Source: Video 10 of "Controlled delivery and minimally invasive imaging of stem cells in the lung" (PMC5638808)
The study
The authors instil small liquid volumes carrying mesenchymal stem cells or fluorescent particles into airways of rat, pig and human lungs, and build small optical probes to look at the lung in place.

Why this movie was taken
To test imaging of the distal rat lung through the pleura with a fibre bundle (about 300 µm across, about 3,000 fibres of about 5 µm each) inserted through a small chest incision. Rats were euthanised, then ventilated through the trachea. Video 10 is described as bright-field, with no fluorescent marker; whether this file is bright-field or fluorescence is unsure. The round field is the bundle face and the honeycomb comes from individual fibres. Single greyscale panel; no clock or scale bar; frame interval not stated.

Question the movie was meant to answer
What can be seen of the distal lung through this probe, and does the view change over time?

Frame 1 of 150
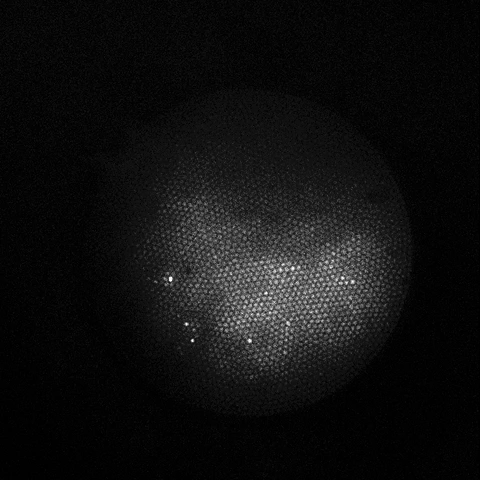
The system is the outermost layer of a rat's lung. A thin pleura, made of mesothelium over connective tissue with collagen and elastin, covers alveoli whose shared walls hold flat type I cells, surfactant-secreting type II cells and capillaries. In life the diaphragm draws air in, elastic recoil and surface tension drive it out, and surfactant keeps the small airspaces from collapsing. This animal is dead, so heartbeat and breathing effort are gone, but a ventilator can still stretch the passive tissue through the trachea. The movie tests whether a bundle against the pleura can resolve this tissue, and whether the view changes as the lung moves.

For now the tissue returns light unevenly: one broad, patchy region is bright while the rest of the face is dim. The paper's neighbouring movies carry labels one number above their described contents, so this is almost certainly the bright-field recording of the distal lung, in which moist pleura and air–tissue interfaces scatter light back. They probably do so most strongly where they lie close to the probe, though uneven illumination could do the same. Inflated rat alveoli are typically several tens of micrometres wide, so only a few would span this field, and I cannot trace any alveolar wall or vessel. The isolated bright points, about one or two fibres wide, could be glints from moist pleura or fibre defects. One frame cannot show whether the lung is being ventilated.

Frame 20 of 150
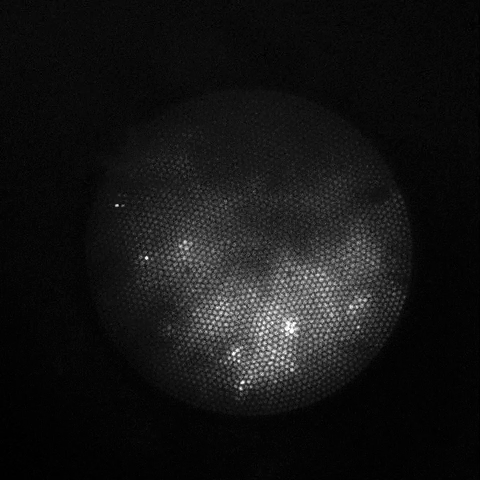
The lung surface has started to move against the probe after a still spell. Through about frame 10 the bright tissue region and most of its points hold their places. From frame 12 it reshapes: a dim notch cuts into its upper edge and deepens until about frame 15, and the strongest return shifts toward the lower rim. The fibre lattice stays put while bright spots appear, vanish and change position, so most are not fibre defects, as I had allowed. They are more likely glints from moist pleura.

The change begins as tilt and spreading. One cluster toward the left rim moves steadily outward from frame 15 while another nearer the centre barely moves until frame 17, so the gap between them grows from about 94 to 112 µm by frame 20 (taking the face as 300 µm). Only then does the second cluster set off toward the lower rim, about 15 µm by frame 20. A ventilator stroke stretching the passive alveoli beneath could do this, and so could a pleura bulging closer to the bundle; a probe merely sliding sideways would not spread the points. One movement without a return cannot settle it. The notch is roughly alveolus-sized, yet no wall outlines it, so I would not call it an airspace.

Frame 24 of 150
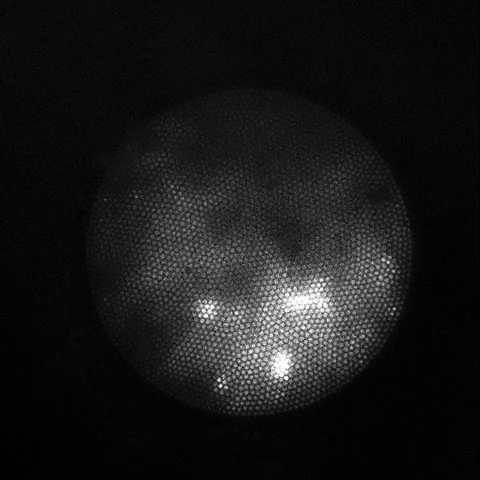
The pleura is now sliding across the bundle toward the lower rim, carrying its bright points with it. The most persistent point travels roughly 37 µm, if the face is 300 µm wide, moving fastest between frames 23 and 24. A close neighbour keeps a nearly parallel course, so both are probably fixed to the lung surface rather than floating in loose fluid. More distant marks do not run parallel: one toward the left rim heads further left and one beside the right rim further right. The points therefore fan out as they slide, which suggests that the surface is expanding, or bulging toward the probe, as well as moving.

Their brightness does not change together: the first point swells and intensifies, the neighbour fades after about frame 21, and a broad glare flares beside the dark notch at frame 24. Local tilt or distance from the probe is therefore probably changing too, as reflections from moist pleura would reveal.

A passive lung stretched by the ventilator could move this way. A sideways shift of the probe would explain the slide but not the fanning. With no return stroke yet, I cannot call it a breath, and no alveolar wall has resolved.

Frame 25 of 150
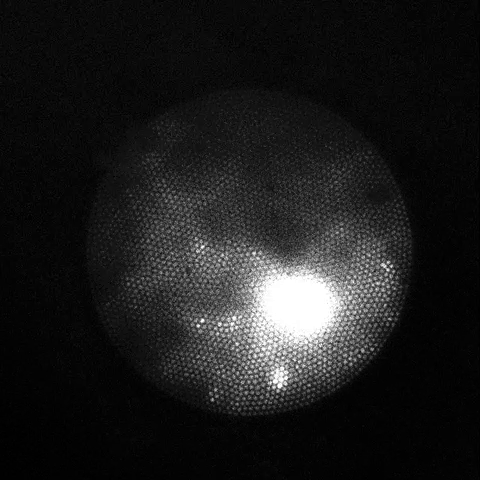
The pleura keeps sliding toward the lower rim, while one patch of it, or of the fluid film over it, suddenly returns enough light to saturate the view. Bright points near the lower rim shift another 11–14 µm in nearly the same direction (taking the face as 300 µm), which strengthens the idea that they ride on the lung surface. Two of them also dim.

The flare swells in one frame from a streak to a disc about 65 µm across, while its brightest core shifts only about 6 µm. That lag alone does not separate it from a fixed structure, because the bright mark at this site was already moving more slowly than the points near the lower rim. The speed of the change is better evidence: a particle or cell would not gain this much brightness in one frame, whereas a mirror-like reflection does so as soon as moist pleura or a curved air–liquid interface faces the probe. I therefore favour a local change in tilt or contact. The disc's width overlaps alveolar size, but saturation spreads it, so it does not measure an airspace.

The dark notch stays nearly in place, so it may be shading rather than tissue structure. The slide has not reversed, so it cannot yet be called a breath.

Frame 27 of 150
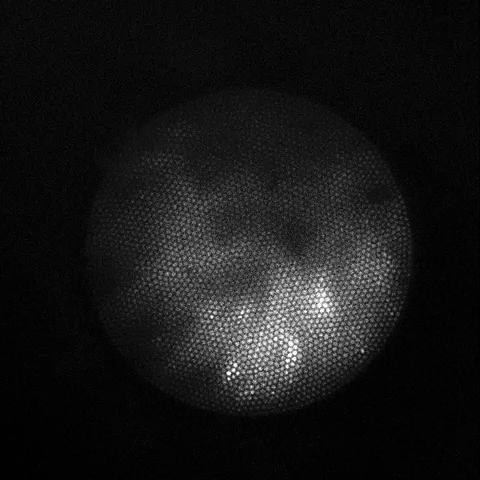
The pleura's slide slows and may then turn back, as the condition producing the strong reflection is abruptly lost. From frame 25 to 26 the trackable points advance only about 5–7 µm toward the lower rim, roughly half the previous step (taking the face as 300 µm), and the flare shrinks only a little. By frame 27 it has collapsed to a narrow streak. Loss this fast fits a mirror-like surface tilting out of alignment better than a fixed particle or cell.

Two bright points near the lower rim now lie about 30 µm back toward the centre, which could be the first return stroke. However, one has changed from a compact cluster to an arc, and a point near the rim has hardly moved, so these may be new glints, or the surface may be shearing or tilting.

A ventilated lung passing a turning point would do this, but so would a rebounding probe. With the glare gone, still no alveolar wall resolves.

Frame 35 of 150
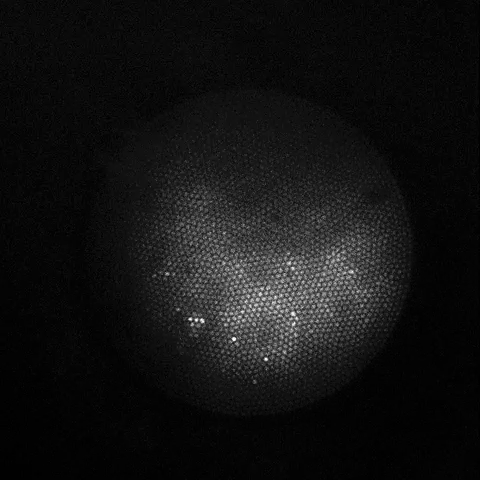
The pleura completes a fast return toward the centre of the probe face, then nearly stops sliding. The bright arc that left me unsure at frame 27 can be followed as it condenses and travels about 37 µm inward by frame 30 (taking the face as 300 µm). With the jump at frame 27 this makes about 70 µm, matching the outward path, so the arc was probably the same landmark. From frame 31 it holds its place to within about 10 µm while fading. The gap between it and a cluster toward the left rim shrinks from about 116 µm at frame 28 to 99 µm by frame 31, so the surface draws together as it slides back.

Elastic recoil and surface tension emptying the passive alveoli after a ventilator stroke would produce a quick, contracting movement followed by a pause. A probe springing back sideways could copy the slide, but not easily the contraction; only a regular repeat would establish ventilation.

After the slide stops, the dark notch fills in from frame 31 to 35 and the tissue's return dims and evens out, so the surface is still settling in tilt or distance. Single-fibre points come and go as glints on a moist film would. No alveolar wall resolves even with the sliding nearly over, so motion blur alone is not hiding it.

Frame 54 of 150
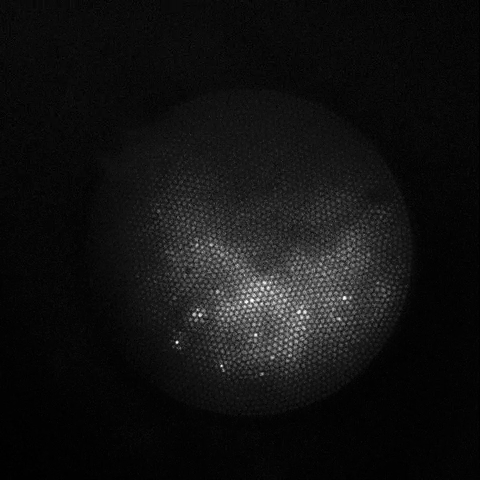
The lung surface finishes settling, rests, then begins what looks like a second movement. The tissue's return keeps changing slowly until about frame 38, by which time the notch has filled in, and then holds the same outline to frame 50. From frame 38 one point near the lower rim holds its place to within a fibre or so, while others blink on and off, as glints on a thin moist film might over still tissue.

Between frames 51 and 54 the notch re-forms in nearly its earlier place, splitting the upper edge of the tissue's return into two arms, and the bright points rearrange. I cannot match enough of them to measure a slide, so this is best read as renewed tilt or contact change.

Recurrence after a long rest is the first hint of a cycle, with onsets about 40 frames apart (frames 11–12 and 51–52). Passive alveoli refilled by a ventilator would probably behave this way, making a one-off probe bump less likely, but one repeat cannot establish regularity. Another bright flare followed by a quick return would strengthen it. Still no alveolar wall resolves.

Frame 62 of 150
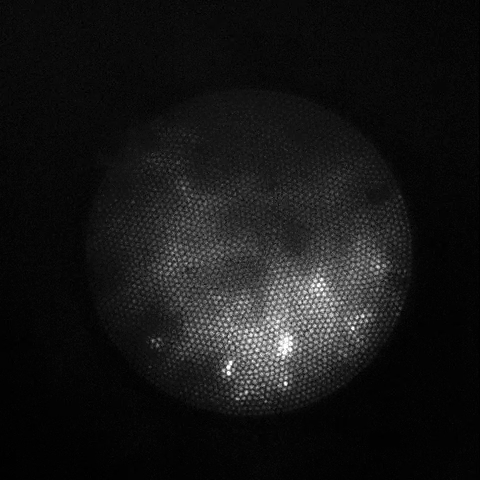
The lung surface repeats its slide toward the lower rim, again spreading as it goes. The most persistent bright cluster travels about 34 µm (taking the face as 300 µm), slowly through frame 57, then about 6–7 µm per frame by frames 59–62. A cluster nearer the left rim moves further sideways, so the gap between them widens steadily from roughly 95 to 120 µm, as it did in the first slide. A mark beside the right rim drifts further right.

Passive alveoli filling beneath an elastic pleura would spread surface landmarks this way. Glints shifting over a surface that is changing curvature could mimic it, as could a change in magnification if the pleura bulges toward the probe, so this is not a strain measurement.

A second slide of similar direction and distance, with the same spreading, makes ventilation more likely than a one-off probe bump, though the return is not yet seen. The notch broadens and spreads sideways, so the fixed shading I suggested cannot explain all of it. The tissue's return brightens and spreads, probably from closer contact, yet no alveolar wall resolves.

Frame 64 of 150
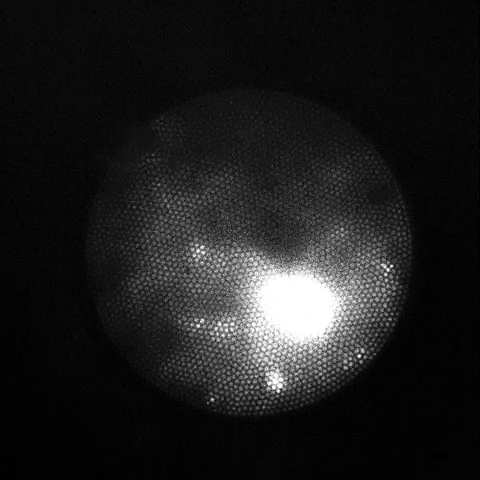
The lung surface reaches the end of the fast part of its second slide, and the strong reflection returns with it, as I predicted for a repeating cycle. Two bright points near the lower rim move together toward it, about 22–24 µm from frame 62 to 63, then about 11 µm by frame 64 (taking the face as 300 µm). The first slide covered the same stretch of path in two frames, so the large step is probably one skipped recording frame rather than a burst of speed.

The flare is already saturated at frame 63 and grows from a disc about 50 µm across to roughly 65–75 µm, while its core shifts only a few micrometres. Again this fits moist pleura, or its fluid film, tilting to face the probe rather than a fixed particle or cell.

The flare is largest about 39 frames after the first one, beside a re-formed notch. A surface regaining nearly the same position and tilt makes ventilator-driven filling of the passive alveoli the likelier cause, though rhythmic probe motion remains possible. The return stroke is not yet visible, and no alveolar wall resolves.

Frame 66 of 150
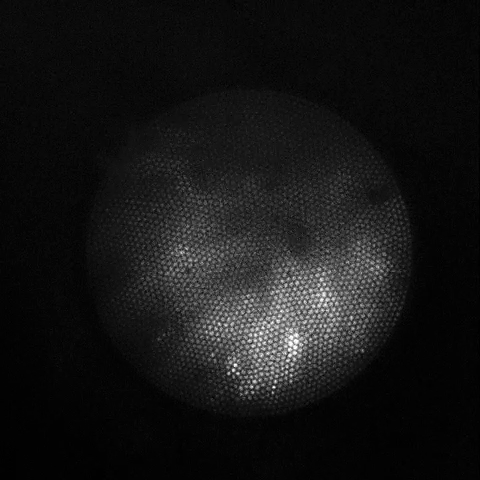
The lung surface passes its second turning point, losing the strong reflection on nearly the same schedule as before: the flare is largest at frames 25 and 64 and lost by frames 27 and 66, both 39 frames apart. The trackable cluster near the lower rim advances only about 3–4 µm by frame 65 (taking the face as 300 µm), so the slide is nearly spent. The flare meanwhile narrows to roughly 45 µm, then vanishes, as moist pleura tilting out of alignment would make it do.

At frame 66 a bright streak lies about 40 µm back toward the centre, possibly the start of recoil. Its shape differs from the cluster's, and a point near the rim barely moves, so it may be a new glint.

This matching sequence strengthens ventilator-driven filling and passive emptying of alveoli, though rhythmic probe motion could match it. The formerly glare-covered tissue now scatters diffusely, yet shows no alveolar wall.

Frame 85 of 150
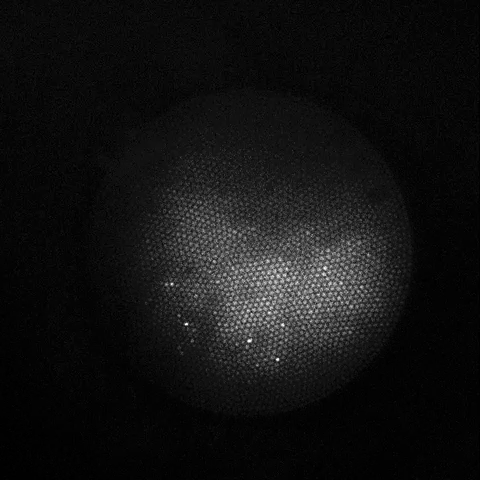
The lung surface completes its second return stroke, then rests, as it did after the first. Between frames 66 and 69 two bright clusters near the lower rim and a fainter patch above them travel together about 26–32 µm toward the centre (taking the face as 300 µm). The streak I doubted at frame 66 starts one of these paths, so it was probably riding on recoiling pleura, and with that jump of about 40 µm the return totals about 70 µm. By frame 71 this cluster has stopped, and from frame 79 several single-fibre points hold their places.

The gap between this cluster and one toward the left rim narrows from about 112 to 100 µm between frames 67 and 70, as it did in the first return. The surface therefore draws together as it slides back, which suits shrinking passive tissue pulled in by elastic recoil and surface tension. Two cycles of spreading slide, glare, quick contracting return and rest make ventilator filling and passive emptying the best reading; a probe rocking toward and away from the lung remains possible.

Between frames 71 and 78 the notch fills in and scatter evens out, still without an alveolar wall. A third movement should begin near frames 90–91.

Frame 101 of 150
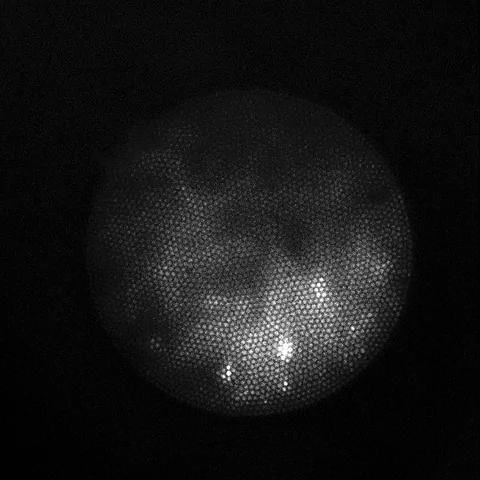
The lung surface begins its third slide on schedule, so its movement now repeats like a regular cycle. It rests through frame 88, bright points rearrange by frame 90, and the notch sharpens by frame 93, within the predicted window. Two close clusters near the lower rim then move together toward it, at about 4 µm per frame between frames 96 and 98 and 7–9 µm per frame by frame 101 (taking the face as 300 µm).

Three accelerating strokes in nearly the same direction, each after a rest, make ventilator filling of passive alveoli the best explanation; chest movement could still rock the probe in the same rhythm. The close pair separates by only about one fibre spacing, but a wider pair, with one member toward the left rim, opens from about 95 µm at frame 94 to 120 µm at frame 101, the same change as in both earlier slides. The surface is therefore spreading again as it slides.

The tissue's return again spreads toward the left rim while the notch breaks into irregular dim patches, probably from renewed contact or tilt. Some are alveolus-sized, but no continuous wall encloses them. If the cycle holds, the glare should saturate near frame 103.

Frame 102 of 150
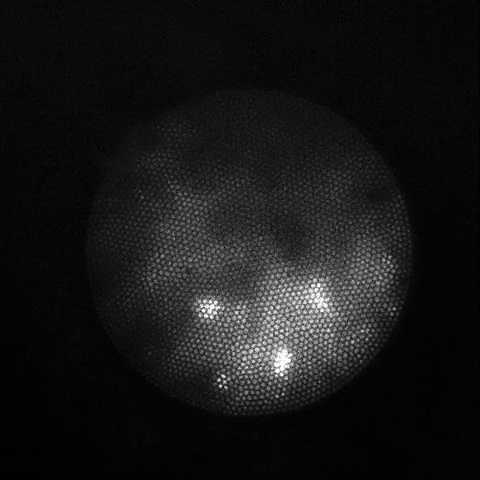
The lung surface is still in the fast part of its third slide, and another patch of moist pleura has just begun to reflect strongly. The two clusters near the lower rim move together another 8–11 µm toward it (taking the face as 300 µm). Their spacing is almost unchanged, but they lie only about 55 µm apart, too close for one step to reveal stretch.

A faint streak at the edge of a dim patch brightens within one frame into a spot about 20 µm wide. It is not the recurring glare: it lies about 85 µm from the place where that arose, and the same place lit up at frames 23–24, just before the first glare. Several patches of the pleura therefore seem to reach a reflecting tilt in a repeatable order.

The glare's own site is where a third cluster, nearer the centre, now changes shape and brightens, having advanced only about 5 µm. It has not saturated yet; frame 103 should test the timing. Ventilator filling remains the best explanation. No alveolar wall resolves.

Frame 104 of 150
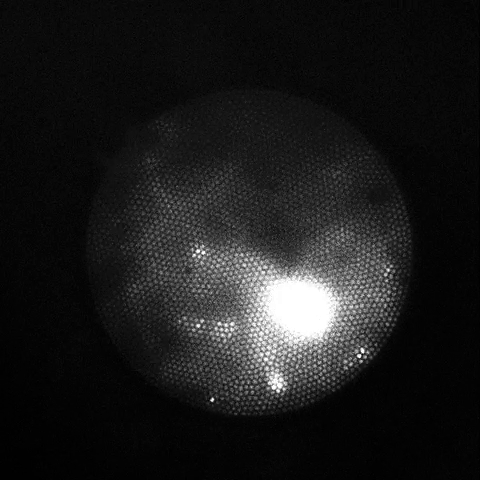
The lung surface nears the end of its third slide, and the strong reflection saturates on schedule at frame 103. Two clusters near the lower rim keep moving together, about 12 µm and then 7–10 µm (taking the face as 300 µm), so the stroke has begun to slow. Their spacing grows from about 57 to 61 µm, less than one fibre. That is as small as uniform spreading predicts for such a close pair, so it neither shows nor excludes stretch.

The glare spreads from about 55 to 65 µm while its centre shifts only about 5 µm. The spot that lit up at frame 102 dims sharply yet travels with the surface, which suggests moist pleura tilting rather than material leaving. The glare is still growing at frame 104, 40 frames after its previous peak, so the stroke falls within about one frame of the 39-frame rhythm.

Three matching cycles make ventilator filling of passive alveoli the strongest explanation, though rhythmic probe motion could copy it. No alveolar wall resolves. The glare should collapse by about frame 106.

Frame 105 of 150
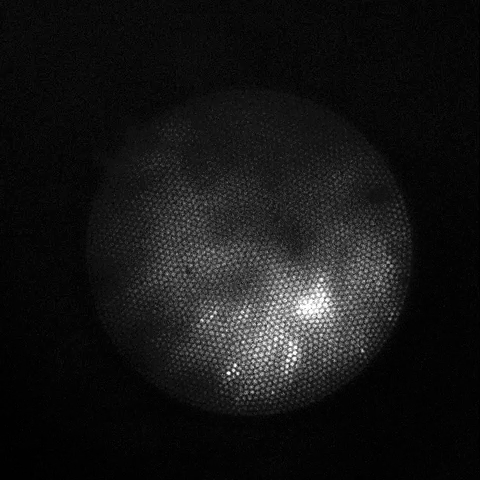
The lung surface turns back and starts its third return, and the strong reflection collapses with it. Two landmarks near the lower rim reappear about 28 and 32 µm back toward the centre, in nearly the same direction (taking the face as 300 µm). One has changed from a compact cluster to an arc, so a new glint remains possible. A point beside the right rim barely moves and fades.

In the second cycle the outward slide totalled about 70 µm, and the return balances it only if a similar one-frame jump was real. Recoil therefore probably starts at more than twice the slide's peak speed, as expected when stretched elastin and surface tension empty passive alveoli against a suddenly opened airway.

The saturated glare shrinks to a core about 25–30 µm wide, 39 frames after its previous loss and one frame before my forecast. At frame 66 no such core remained, so this return is caught a fraction of a frame earlier in its course and the true period is probably slightly above 39 frames. The uncovered tissue scatters diffusely, without alveolar walls.

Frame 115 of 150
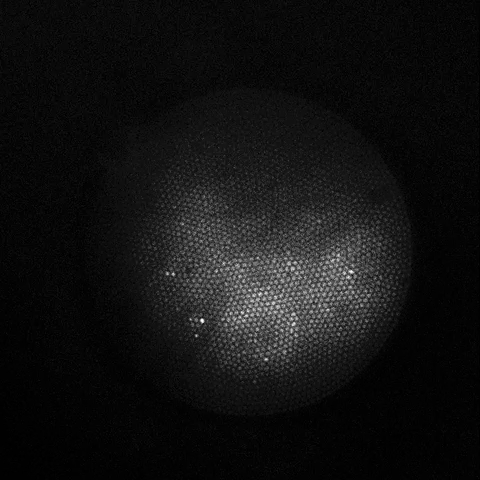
The lung surface finishes its third return and settles toward rest. Two landmarks near the lower rim travel together about 23–27 µm toward the centre between frames 105 and 107 (taking the face as 300 µm), 7–9 µm more by frame 108, then almost stop by frame 110. Added to the jump I doubted at frame 105, this return totals about 65–70 µm, close to the second cycle's outward slide, so the jump was probably real.

A fast start that decays to a stop is how passive alveoli should empty: recoil is strongest when elastin is most stretched and weakens as volume falls. The close pair keeps its gap to within a fibre, but the wider pair reaching toward the left rim narrows from about 116 to 99 µm between frames 106 and 109. The surface thus contracts as it returns, reversing the widening of the outward slide.

After the sliding stops, the points fade in place, the notch fills in and the scatter evens out, still changing at frame 115, perhaps from slow viscoelastic settling or redistribution of pleural fluid. No alveolar wall resolves. The fourth slide should begin near frames 129–132; rhythmic probe motion remains possible.

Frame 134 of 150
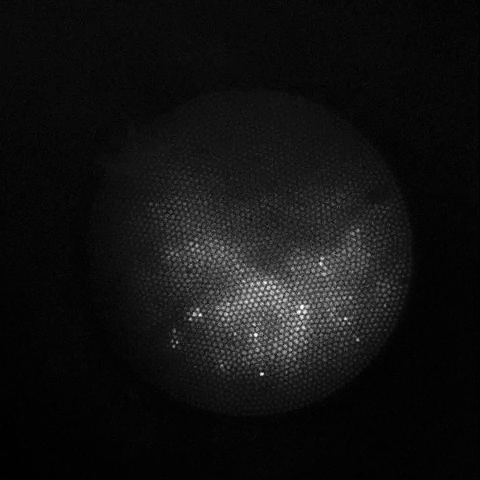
The lung surface rests, then starts its fourth movement within the predicted window, so four onsets now follow the same rhythm. One point near the lower rim holds its place to within a fibre from frame 118 to 128, and others match between 125 and 128. That is expected when passive alveoli sit at their end-expiratory volume. By frame 131 these points have vanished or rearranged and the tissue's return has dimmed. By frame 134 the notch has deepened, splitting the return into two arms.

The first change is again mainly tilt or contact, not a slide. Two bright clusters move apart instead, from about 87 to 100 µm (taking the face as 300 µm). Filling alveoli could stretch the pleura this way, but both clusters change shape, so shifting glints could mimic it.

Ventilator filling remains the best explanation, although rhythmic probe motion is not excluded. No alveolar wall resolves. A slide should follow now, with glare saturating near frame 142 and collapsing by 144.

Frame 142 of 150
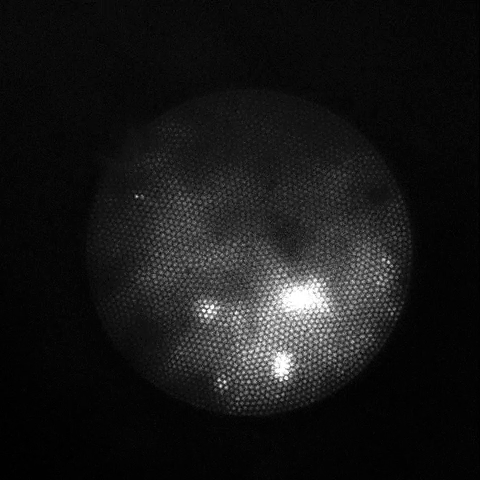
The lung surface makes its fourth slide, and the strong reflection begins to saturate at frame 142 as forecast, 39 frames after the third. The brightest cluster travels about 55 µm toward the lower rim (taking the face as 300 µm), barely moving at first, then about 6–8 µm per frame, and 11 and 14 µm in the last two steps. The pleura is therefore still in its fast phase.

A cluster toward the left rim drifts further sideways, widening its gap from the brightest one from about 97 to 115 µm by frame 139, while a mark beside the right rim moves right. The same widening accompanied all three earlier slides, so the surface fans out with every stroke. A nearer pair keeps its spacing to within a fibre, but at that distance uniform spreading would add no more. Alveoli filling beneath the pleura, or a pleura bulging toward the probe, explains this better than a probe rocked purely sideways.

The flare grows from a streak to about 50 µm within one frame, while the brightest cluster also swells, fitting moist pleura tilting toward the probe. Diffuse return spreads leftward, without resolving alveolar walls. The glare should collapse by frame 144.

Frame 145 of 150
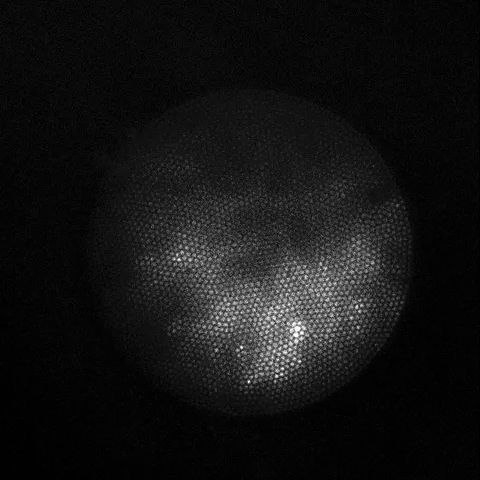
The lung surface spends the last of its fourth slide, then recoils. The brightest cluster near the lower rim advances about 11 µm to frame 143 and only 4 µm to frame 144 (taking the face as 300 µm), so the outward total reaches roughly 70 µm, as in the second cycle. By frame 145 a similar pair of clusters lies about 50–55 µm back toward the centre. If these are the same landmarks, most of the return happens in one frame, as fast early emptying of stretched alveoli would allow; their shapes have changed, so new glints remain possible.

The glare peaks near 65 µm, narrows to 50 µm while barely shifting, and is gone by frame 145, not the 144 I forecast. Its sequence matches the second cycle's 79 frames later, so the period is probably nearer 39.5 frames. That regularity suits a ventilator, though probe rocking could share it. The uncovered tissue shows no alveolar wall.

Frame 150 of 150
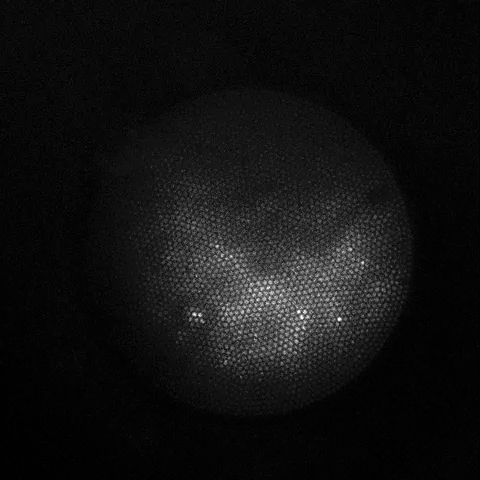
The lung surface finishes its fourth return as the movie ends. The brightest cluster near the lower rim moves about 10 µm toward the centre by frame 146, then only 2–4 µm per frame, and is still from frame 148 (taking the face as 300 µm). Added to the jump at frame 145, the return totals about 65–70 µm. This closely balances the outward slide, so those were probably the same landmarks. The sliding has stopped, but the notch is still deep, so the slow settling that followed each earlier return is cut off.

The gap between this cluster and one toward the left rim narrows from about 112 to 98 µm, as in all three earlier returns. Spreading on every outward stroke and drawing together on every return is what an elastic pleura over filling and emptying alveoli would do, although a change in its curvature or distance from the probe could mimic it.

Four similar cycles best fit ventilator filling and passive elastic emptying of alveoli; a probe rocking toward and away from the lung remains possible. The probe thus reports surface motion and changing reflection, but no alveolar wall resolves even when the landmarks are still.

